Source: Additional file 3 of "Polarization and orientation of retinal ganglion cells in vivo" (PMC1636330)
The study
The authors use 4D confocal microscopy in live zebrafish embryos to follow single retinal ganglion cells (RGCs) as they differentiate within the retinal neuroepithelium, and ask what sets their polarity and orientation.

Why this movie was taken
Slit proteins are implicated in axon guidance and neuronal migration, so the authors screened Slit morphants for defects in RGC polarization. This embryo carries the ath5:gap-gfp transgene (membrane-targeted EGFP under the ath5 promoter, labelling RGCs and their precursors; shown in greyscale) and was injected with a Slit1b morpholino. Recording starts at 48 hours after fertilization. The printed clock (hours:minutes:seconds) runs from 0 to 13 h, about 10 min per frame. Single panel; images in the study are usually maximum projections of confocal stacks. In the first frame, dashed lines are labelled Apical (top) and Basal (bottom), and Ventral is marked at the right. An arrow marks the cell body of one followed RGC; an arrowhead is used for another part of it. Scale bar 15 µm.

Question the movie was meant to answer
How do the shape, position and processes of an RGC change over time in a Slit1b morphant retina?

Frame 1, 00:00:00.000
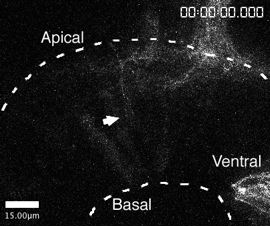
The retina at this stage is a pseudostratified neuroepithelium, about 65 µm deep here, whose progenitors stretch from the apical surface, beside the pigment epithelium, to the basal surface facing the lens. In wild-type retinas, progenitors divide apically. A newborn RGC then keeps an apical process while its soma moves basally, sends an axon from its basal side along the inner surface toward the optic nerve head, later withdraws the apical process and grows dendrites toward the forming inner plexiform layer. Ath5 drives RGC fate, so membrane GFP reports cells entering this programme and outlines their processes. Slit1b is a secreted ligand for Robo receptors; knocking it down tests whether the RGC needs that cue to orient its axon or detach apically.

The followed cell has only just begun to show the reporter. A fine, beaded apical process rises from the arrowed region, roughly midway through the epithelium, nearly to the apical surface, so the cell still looks neuroepithelial. Its soma is barely outlined, and no axon can be made out. Most of the surrounding retina is similarly dim. Ventrally, beside the basal surface, a bright fan of fine fibres converges to a point and probably consists of axon bundles from RGCs that matured earlier. The branched bright signal at the apical margin extends beyond it, so it may not be retinal at all. Ventral retina normally differentiates early, so this region may be lagging, perhaps because of the morpholino, though mosaic labelling could look the same.

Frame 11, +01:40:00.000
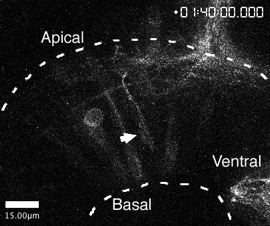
The followed cell is moving its soma basally while keeping a long apical process, the usual first step of RGC differentiation, so losing Slit1b has not blocked it here. The soma now shows as a slender spindle, roughly 8 µm deeper than at the start, and it tapers to a basal end that fades short of the basal surface, with no axon visible. Stronger GFP along the process probably reflects reporter accumulation as the ath5 programme proceeds.

The apical process was still continuous at 01:20. By 01:40 it has a gap below a short segment at the apical surface, and the part below ends in a small swelling. It may be starting to detach, but the missing stretch could simply be too thin or out of the imaged volume.

Neighbouring cells also brighten, which supports late onset over absent labelling. One elongated neighbour rounds up at mid-depth after about 01:10, away from the apical surface. That could be an unusual non-apical mitosis or a change of soma shape, and no division is seen.

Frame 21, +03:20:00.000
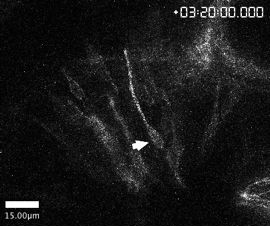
The followed RGC keeps its apical attachment while its soma takes shape and starts a basal process, and basal translocation has nearly stalled. By 02:00 the process again runs unbroken to the apical margin and stays so to 03:20, so the earlier gap was not detachment but probably a stretch too faint or out of the volume. It brightens strongly, with a thickened stretch around 02:50–03:00, suggesting accumulating GFP membrane and perhaps transported material. The soma becomes a compact teardrop well short of the basal surface. Its small shift roughly matches the drift of the surrounding tissue. From 03:00 a fine tail leaves the soma's basal end, reaching several micrometres by 03:10; it could be a young axon or a trailing neuroepithelial process.

The rounded neighbour may have divided away from the apical surface: at 01:50 it resolves, for one frame, into two small adjoining rounded outlines above a larger one. By 02:00 it is again a single body, and from about 02:30 it re-elongates into a basally directed spindle, so overlapping cells remain possible and a non-apical mitosis is unproven. Rounded cells also appear near the apical surface, and one becomes a spindle by 03:20, as expected of newly born ath5 cells. The ventral neighbour draws out a fine basal tip, so basal extension is still possible in this morphant.

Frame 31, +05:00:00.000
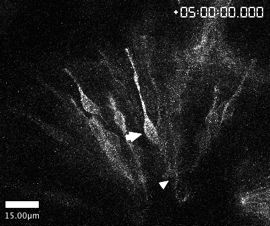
The followed RGC now builds basally while its soma slips back apically. The soma holds its depth until about 04:10, then moves roughly 4–5 µm toward the apical surface by 04:40 and stays near there. The apical tip barely moves, so the attached process shortens and thickens, which tissue drift would not explain. The soma may be pulled along its anchored process, an early sign of unstable basal positioning. Whether this reflects Slit1b loss cannot be judged from one cell.

The fine basal tail lengthens: by 03:30 it reaches the ventral neighbour's basal process, by 04:00 it bends toward the basal surface, and from 04:20 a faint thread leads toward the arrowhead. A hooked ending there at 04:50–05:00 could be an axonal growth cone turning ventrally, but the neighbour's basal tip occupies the same area, so its owner is uncertain.

A dorsal neighbour moves its soma basally until about 04:10, then pauses. The adjacent spindle condenses a soma at mid-depth, and GFP brightens in several cells, showing that ath5-driven differentiation continues.

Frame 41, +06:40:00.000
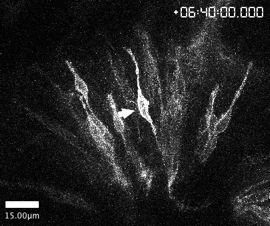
The followed RGC now appears to grow its axon while its soma keeps retreating apically, so axon extension and basal soma placement are uncoupled here. The soma moves roughly 10 µm toward the apical surface, unevenly, with clear advances by 05:20 and again after 06:20. The apical tip stays nearly fixed, so the process between them shortens by about a third. The adjacent spindle holds its depth, ruling out simple tissue drift. The dorsal neighbour's soma also slips apically, so this instability is not unique to the followed cell; the morpholino's role is still open.

The basal end stretches into a thick stalk and fine thread leading to the basal margin. There, a process pointing straight basally at 05:30–05:50 bends, and by 06:40 runs ventrally along the surface, as an axon would. This strengthens the earlier growth-cone reading, though dim cells converging there leave ownership unproven. Fine side filaments near the soma at 06:40 may be exploratory filopodia or early dendrites.

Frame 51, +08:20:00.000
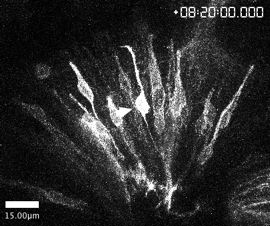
The followed RGC has stopped retreating apically and rounds up into a compact soma, but it has not released its apical attachment. After a last small apical shift by about 07:00, the soma stays within roughly 2–3 µm, and the thick basal stalk narrows to a fine thread, as if its cytoplasm has drawn back into the soma. The apical process remains continuous after more than eight hours. Its tip repeatedly puts out and withdraws short side projections along the apical margin through this period, the longest bending dorsally at 08:10–08:20, so it is probably exploring there. In the same study's movie without morpholino, two RGCs released the apical surface within roughly two and a half to four hours of first being followed. Later zebrafish work links Slit1b–Robo3 signalling to apical retraction. The persistence here is therefore suggestive, though stages and regions differ and only one cell is followed.

The dorsal neighbour trails a thin basal thread past the adjacent spindle, so it too has extended basally. Short, spiky protrusions form where basal processes converge, suggesting active growth cones. The ventral-running process faintly reaches the ventral fibre bundles around 07:40 but shows no net advance by 08:20, and its owner remains unproven. The earlier side filaments were transient, favouring filopodia over dendrites. Ventral neighbours brighten into distinct spindles, so ath5-driven differentiation continues.

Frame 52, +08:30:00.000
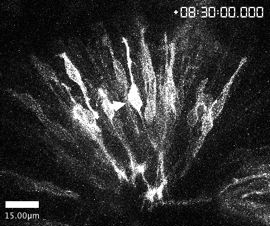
The followed RGC holds its soma position and stays attached apically, while its apical tip stops reaching sideways. The whole retina jumps together and some ventral cells look different, so the imaged volume was probably reset. I therefore judge positions relative to neighbours and treat small gains or losses cautiously. The dorsally bent end, about 3 µm long, is gone, leaving a straight process of unchanged length to the soma. This fits a brief exploratory extension that was withdrawn, or left the volume, rather than detachment. The soma lengthens slightly into a teardrop and still trails a fine basal thread.

The dorsal neighbour's soma now sits about 4–5 µm nearer its apical tip. Its long thin basal thread is replaced by a shorter, thicker process ending in a small swelling, as if the thread had retracted along with the soma. That continues its apical slippage, unless the new volume exaggerates it.

At the basal surface, the ventral-running process is now a straight, beaded strand reaching nearly to the ventral fibre bundles. It may have lengthened, as an axon joining earlier RGC axons would, but its owner is still unresolved.

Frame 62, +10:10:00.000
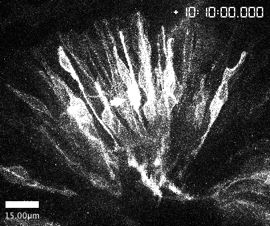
The dorsal neighbour now regrows a long basal process from a soma sitting almost at the apical margin, so a retained apical position does not prevent basal extension. Its process is forked at 08:40 and a short, swollen stub by 08:50–09:00. By 09:20 fine, branched strands reach roughly 15–20 µm deeper, and by 10:10 a slender process ends in a small spread tip. That speed suggests active axon-like outgrowth, though overlapping strands may exaggerate it. Its identity is unproven: in mouse, Math5-lineage cells also become photoreceptors and other neurons (PMC2994854), so its apical return need not be an RGC defect.

A ventral pair of overlapping cells shows apical movement too: the brighter, more basal soma slides up about 8 µm between 09:10 and 09:50 until it abuts its partner.

The followed RGC still neither translocates basally nor detaches. Its soma stays level with its neighbours, and a side filament on its apical process at 09:50 is gone by 10:10, suggesting brief exploration.

At the basal surface, the thin ventral strand spans the gap to the ventral fibre bundles by 08:40–09:10, the path an RGC axon should take. A straight spike shoots lensward beyond the converging processes at 09:20, then shrinks over the next 50 minutes. From 09:40 a thicker process extends ventrally along the surface. Growth cones are probably testing and withdrawing a wrong route while favouring the surface route, but their parent cells remain unresolved.

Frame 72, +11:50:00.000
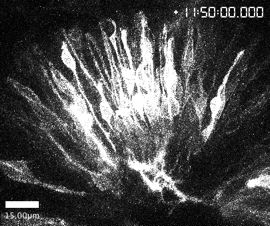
The retina is now mainly remodelling processes, with little net progress toward a basal RGC layer. The followed RGC still appears apically attached after almost twelve hours. Its soma is merging visually with brightening neighbours, so a possible basal shift of a few micrometres is uncertain.

The dorsal neighbour's basal process stalls. Its branched tip at 10:40 is reduced to a tapered end by 11:50, with no clear advance, while its soma rounds up close to the apical margin. The ventral pair straightens its apical process. Its basal thread keeps its reach until 11:40, while a swelling forms where it bends; at 11:50 the swelling is prominent and the thread beyond it only faint, so cytoplasm may be collecting there, but retraction is not established.

At the basal surface, the converging processes become a looped meshwork with brief spikes toward the lens. The thick ventral process advances about 6 µm toward the ventral fibre bundles by 11:40. Growth cones are probably still exploring, but their parent cells remain unresolved.

A dim, round cell about 8 µm across appears at the apical margin beside the dorsal neighbour at 11:10–11:30, then loses its clear outline, as in the usual apical mitosis; no daughters are resolved. Nearby, from 11:10, the apical end of a labelled process arches around a dark round space, perhaps an unlabelled rounded cell.

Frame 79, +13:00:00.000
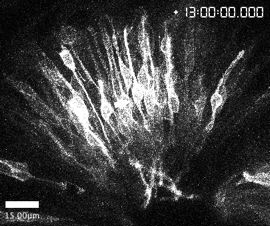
The central RGCs, including the followed one as far as it can be traced, end the 13 hours still strung between the two surfaces, with somata at mid-depth and apical processes intact. The final frame is dimmer throughout, so the fainter signal is not GFP loss, and single somata separate again. No continuous basal RGC layer has formed. The dorsal neighbour's soma also stays at the apical margin.

The main activity is at the basal surface. The looped meshwork opens into finer strands, and from about 12:20 one strand grows straight basally, reaching a few micrometres toward the lens by 13:00. The ventral process, meanwhile, draws back about 5 µm from its furthest reach, already before the dim last frame, so my earlier view that growth cones favour the surface route now looks weaker. This fits misrouted exploration, but Slit1b's role needs controls.

The ventral pair's basal process fluctuates rather than steadily shortening: its swollen end slims and reaches several micrometres deeper around 12:30, with a faint thread beyond it, and looks short and bulbous again only in the dim last frame. The far dorsal cell's basal process thins to a thread with two swellings without lengthening. The apical process that arched around a dark round space straightens by 12:20, as it would if an unlabelled cell there had finished dividing or moved away; no division is seen.

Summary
RGCs arise from a neuroepithelium spanning the apical and lens-facing basal surfaces. Normally the soma moves basally, the axon grows from the basal side, and the apical process is withdrawn. In this Slit1b morphant, the followed cell began with a thin apical process and barely detectable GFP. It moved its soma about 8 µm basally by 01:40, stalled, and formed a teardrop-shaped soma by 03:20. From about 03:00 it extended a fine basal tail that probably became an axon. Meanwhile, from about 04:10 to 07:00, its soma slipped back roughly 15 µm toward its attached apical tip. By 08:20 the soma had rounded up at mid-depth, trailing a fine basal thread, and the apical tip repeatedly put out short side projections. Neighbours switched on GFP and grew processes, so the ath5 programme continued. By 13:00 the central cells, including the followed one as far as it can be traced, still had mid-depth somata and apical processes. At the basal surface, processes kept extending and withdrawing; a thin strand bridged to ventral fibre bundles around 08:40–09:10, while a thicker ventral process advanced and then drew back.

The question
Partly answered. The followed RGC stays elongated along the apical–basal axis, with a teardrop-shaped to rounded soma. Its soma moves basally, then reverses (00:00, 03:20 and 08:20). Its apical process shortens as the soma returns but shows no clear detachment; after about 11:50 crowding makes tracing less certain. It extends a basal process (03:00–06:40), later a fine thread (08:20), so basic polarity survives. Axon identity and direction remain unresolved because several processes converge basally (10:10, 13:00). In the study's movie without morpholino, two RGCs moved basally without such a reversal and released the apical surface within about four hours of being followed. The contrast suggests delayed release here, but that movie starts at 32 hours and so few cells cannot show that Slit1b loss caused the soma reversal or lasting attachment.

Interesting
1. The somata of the followed cell, a dorsal neighbour and a ventral cell slip apically (04:10–09:50). Anchored apical processes may pull them back, or basal anchorage may be weak. Some neighbours may instead be other ath5-lineage cells: zebrafish photoreceptor precursors, for example, are seen more basally before they reach the apical side (PMC5767219). The followed cell's reversal is clear; the cause is not. Laser-cutting the apical process, compared with control embryos, would test whether it pulls, and fate markers would test identity.

2. The dorsal neighbour's basal thread gives way to a short, swollen process (08:30–09:00) and regrows by 10:10 while its soma stays near the apical margin, suggesting that basal soma placement is not required for basal outgrowth. I am fairly confident of the outgrowth, less so that it is an axon. Sparse labelling with axonal and microtubule-polarity markers could identify it.

3. Basal processes send out and withdraw spikes toward the lens (08:20–10:10), and one strand reaches lensward by 13:00, possibly through weakened guidance at the inner surface, although a strand also reaches the ventral fibre bundles. Repeated exploration is likely; misrouting is uncertain. Single-cell labelling with a lens or basal-lamina marker, plus Slit1b rescue, would show which cells do this and whether Slit1b restrains them.

